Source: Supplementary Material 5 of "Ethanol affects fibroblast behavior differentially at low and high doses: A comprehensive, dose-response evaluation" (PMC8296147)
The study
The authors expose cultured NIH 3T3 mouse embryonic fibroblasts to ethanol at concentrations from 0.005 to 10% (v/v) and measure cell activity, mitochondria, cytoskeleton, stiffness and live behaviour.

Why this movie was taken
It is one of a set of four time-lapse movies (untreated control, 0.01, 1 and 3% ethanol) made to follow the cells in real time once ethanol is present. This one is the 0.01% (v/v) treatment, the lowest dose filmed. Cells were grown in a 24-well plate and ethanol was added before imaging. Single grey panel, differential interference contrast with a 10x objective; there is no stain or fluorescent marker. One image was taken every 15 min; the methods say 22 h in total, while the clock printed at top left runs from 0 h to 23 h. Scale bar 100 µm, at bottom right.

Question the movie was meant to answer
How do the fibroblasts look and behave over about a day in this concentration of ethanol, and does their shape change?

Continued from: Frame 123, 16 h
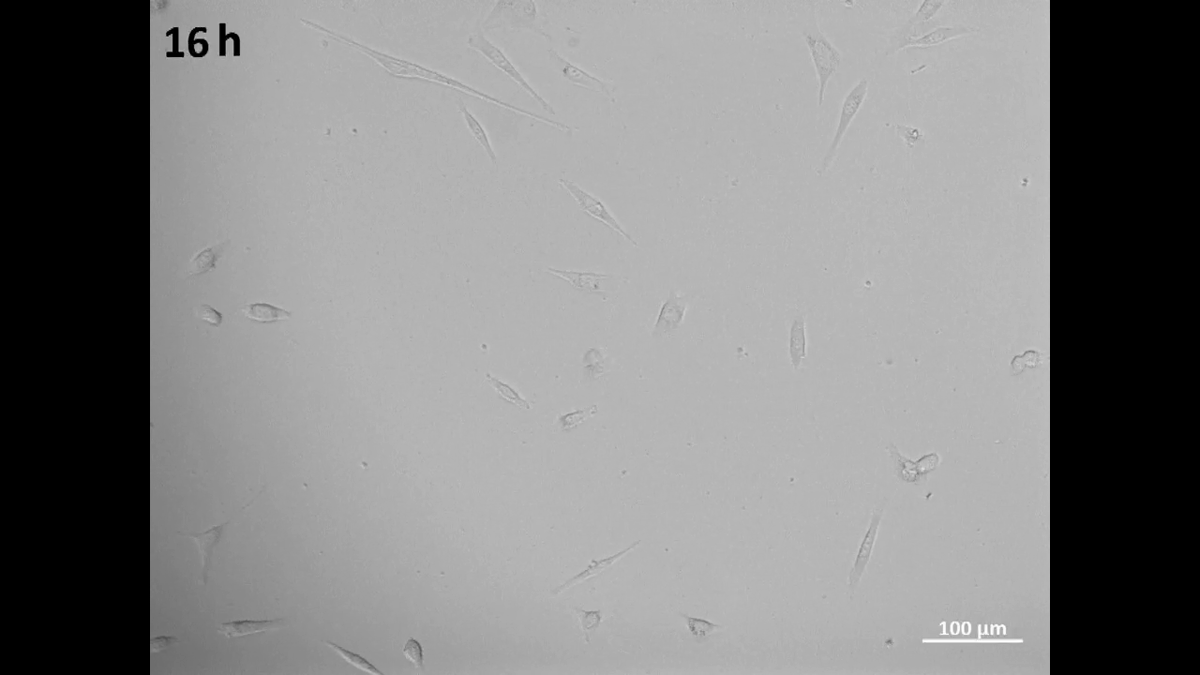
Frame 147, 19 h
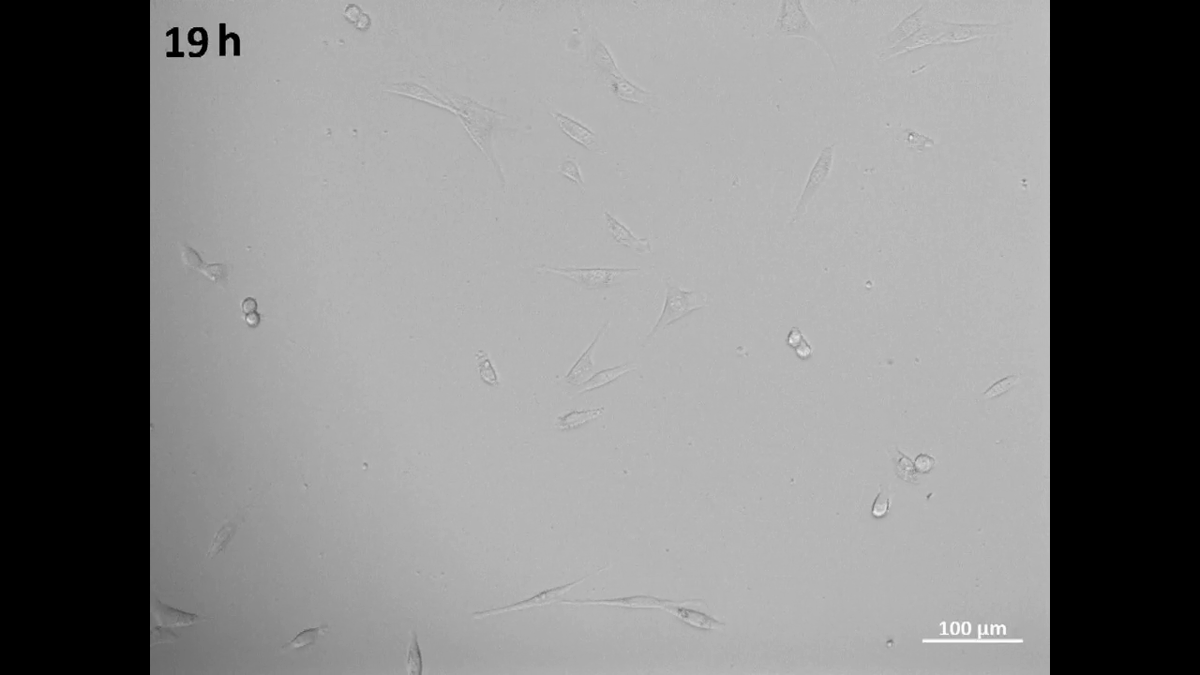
Several fibroblasts enter and complete mitosis within about three hours, so the cell cycle is still running at this dose. At the left, two short spindles round up; one becomes two touching spheres, still unspread about two hours later, while the other's apparent daughters already flatten. A spindle above the centre rounds, divides and its likely daughters crawl apart, and a cell at the top edge rounds and then becomes a doublet. Later, the cell right of centre goes from spindle to sphere to doublet within about an hour, probably by mitotic rounding and actomyosin-ring constriction.

The two halves of the central patch become two adjoining spindles, which supports the earlier division, and the right-edge doublet also separates. The granular upper-right cluster stretches again and puts out a short process, weakening the case for death.

Contractile shape changes continue. The roughly 290 µm upper spindle pulls in to about 100 µm, and the lower-right spindle collapses toward its upper end; its cause is unclear. The bottom cells instead extend into an end-to-end chain. One lower-right cell is rounded again beside its granular neighbour.

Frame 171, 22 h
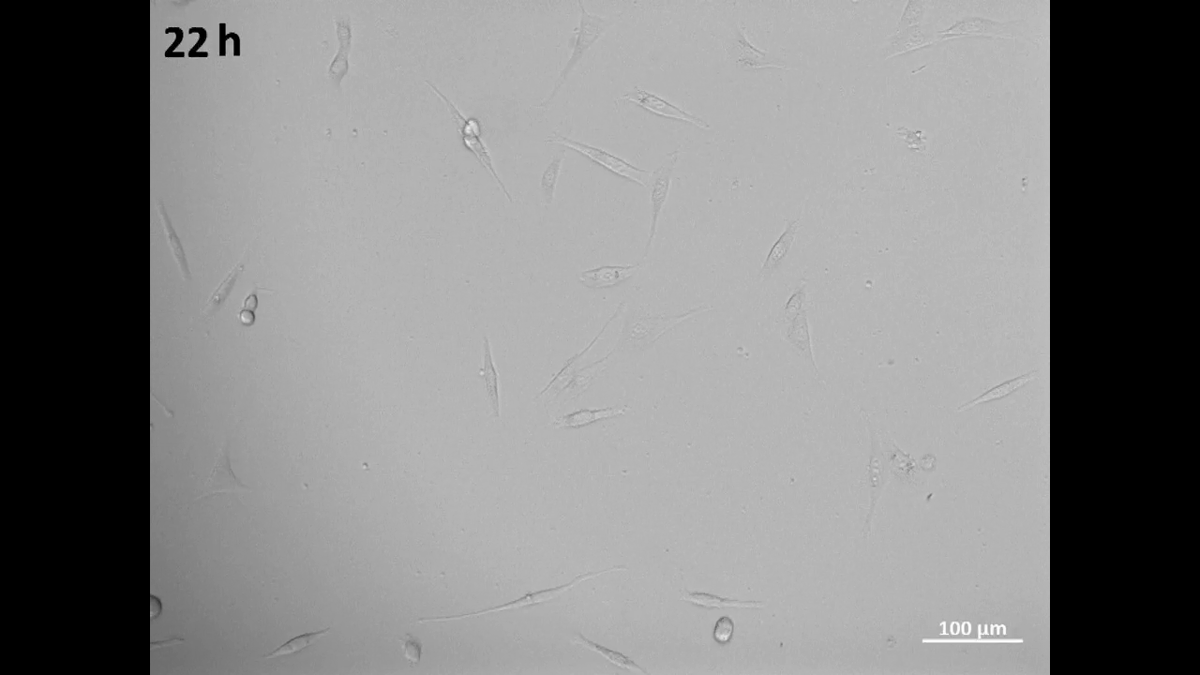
The fibroblasts are finishing divisions at different speeds and crawling on as spindles. The doublet right of centre flattens within about an hour and is now two adjoining, tapered cells, while the left doublet respreads unevenly: one sister extends a thin process, but the other is still a sphere about five hours after they were first seen paired. Sisters may differ in how fast they rebuild integrin adhesions, though so long a delay could also mean that this cell is unhealthy. The other left-hand daughters separate into long spindles, supporting division.

The upper fan-shaped cell rounds late, blebs and now looks two-lobed between long thin processes, perhaps mitosis with retained processes, although a second cell lying on top is possible. The spindle right of centre contracts to an oval and re-extends within about an hour. The bottom chain breaks up as one member rounds and stays so for about two hours.

The rounded lower-right cell abruptly loses its high-contrast edge within about 15 min and stays a dull, motionless disc beside its granular neighbour, which suggests that its membrane failed and it died. The upper-right cluster roughens again. Most cells remain attached and polarised.

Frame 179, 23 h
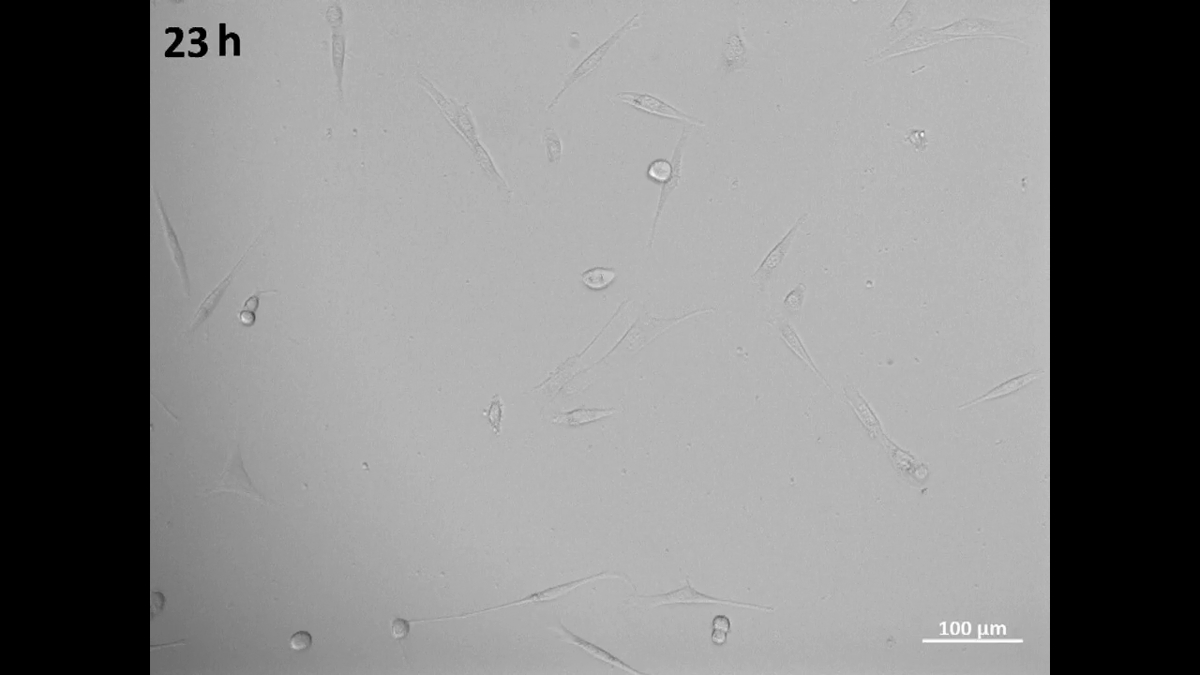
The fibroblasts are still dividing and reshaping at the end of the day. The bottom cell that had stayed round for about two hours splits into two touching spheres, so its rounding was mitotic. The upper two-lobed cell quickly flattens into two adjoining spindle-like bodies, favouring division with retained processes over a cell lying on top. The long spindle above the centre later pulls in to a smooth sphere, as does the lower-left spindle; both could be entering mitosis or simply contracting.

Of the pair right of centre, one rounds and partly retapers while the other stretches away, so the sisters separate. The spindle left of centre collapses abruptly to a rough-edged ball and lengthens only slightly, suggesting contraction with blebbing; stress is possible. The left doublet has still not fully respread, and the upper-right cluster remains compact.

Across 23 h, shape changes are mostly reversible, with repeated divisions and no culture-wide rounding or detachment. Subtler effects on speed or cell-cycle timing need the control.

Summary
NIH 3T3 fibroblasts move by balancing actin protrusion and integrin adhesion against actomyosin contraction, and they normally loosen adhesions and round up to divide. None of these molecules is labelled, so their roles are inferred from shape. At 0 h, about two dozen sparse cells were short spindles, ovals or spheres, and one lower-right sphere split in the first 15 min. By 2 h most were spreading and tapering, and one long tail had begun to release. From then on crawling, reversible collapse and division overlapped: by 8 h the upper-right fan-shaped cell had given two separating cells, round-then-split divisions followed by 10 h, and more came up to 23 h, about eighteen probable divisions in all. By 16 h several cells were long spindles, one about 290 µm. About forty cells were in view at the end, though migration across the field edge also affects that count. A few cells stayed compact or granular, and one lower-right cell probably died late, when its outline abruptly dulled.

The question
The fibroblasts stay mostly attached, polarised, motile and dividing through the day in 0.01% ethanol. Their shape does change: short ovals and spindles give way to longer spindles, the typical long axis rising from about 40 to nearly 50 µm in the first four hours and to about 65 µm at the end, while individual cells repeatedly round and re-extend. The untreated control of the same set starts denser but does the same early on, from about 40 to nearly 60 µm by 4 h, and it too shows divisions, collapses and strands left on the plastic. The elongation therefore mostly fits spreading after plating rather than an ethanol effect. With one field per condition and different densities, I cannot exclude modest effects on speed, division timing or occasional cell loss.

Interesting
First, extended spindles repeatedly collapse within about 15–30 min and re-form, sometimes on a new axis (left spindle, around 14 h). A control cell does the same, so ethanol is not required. In other cultured cells partial loss of adhesion triggers actomyosin-driven rounding in interphase (PMC10165398), which may explain it; I am sure of the collapses, less so of the cause. Paxillin and myosin imaging, traction force measurements and ROCK inhibition would test it.

Second, sister cells respread unequally: in the left doublet one extended a process while the other was still spherical about six hours after pairing. A control doublet also kept one sister spherical for some four hours. They may inherit adhesion components or membrane unevenly, or one may be unhealthy. Confidence is moderate, from few pairs. Lineage tracking with labelled integrin and a viability dye would help.

Third, the upper fan-shaped cell seemed to divide with long processes retained (22–23 h), and another cell regrew a process along its old line (by 8 h). In other cultured cells retraction fibres keep a memory of the mother's shape and guide the daughters' respreading (PMC7614879), and something similar may preserve direction here. This is tentative; membrane and chromatin labels, plus laser cutting of fibres, would test it.

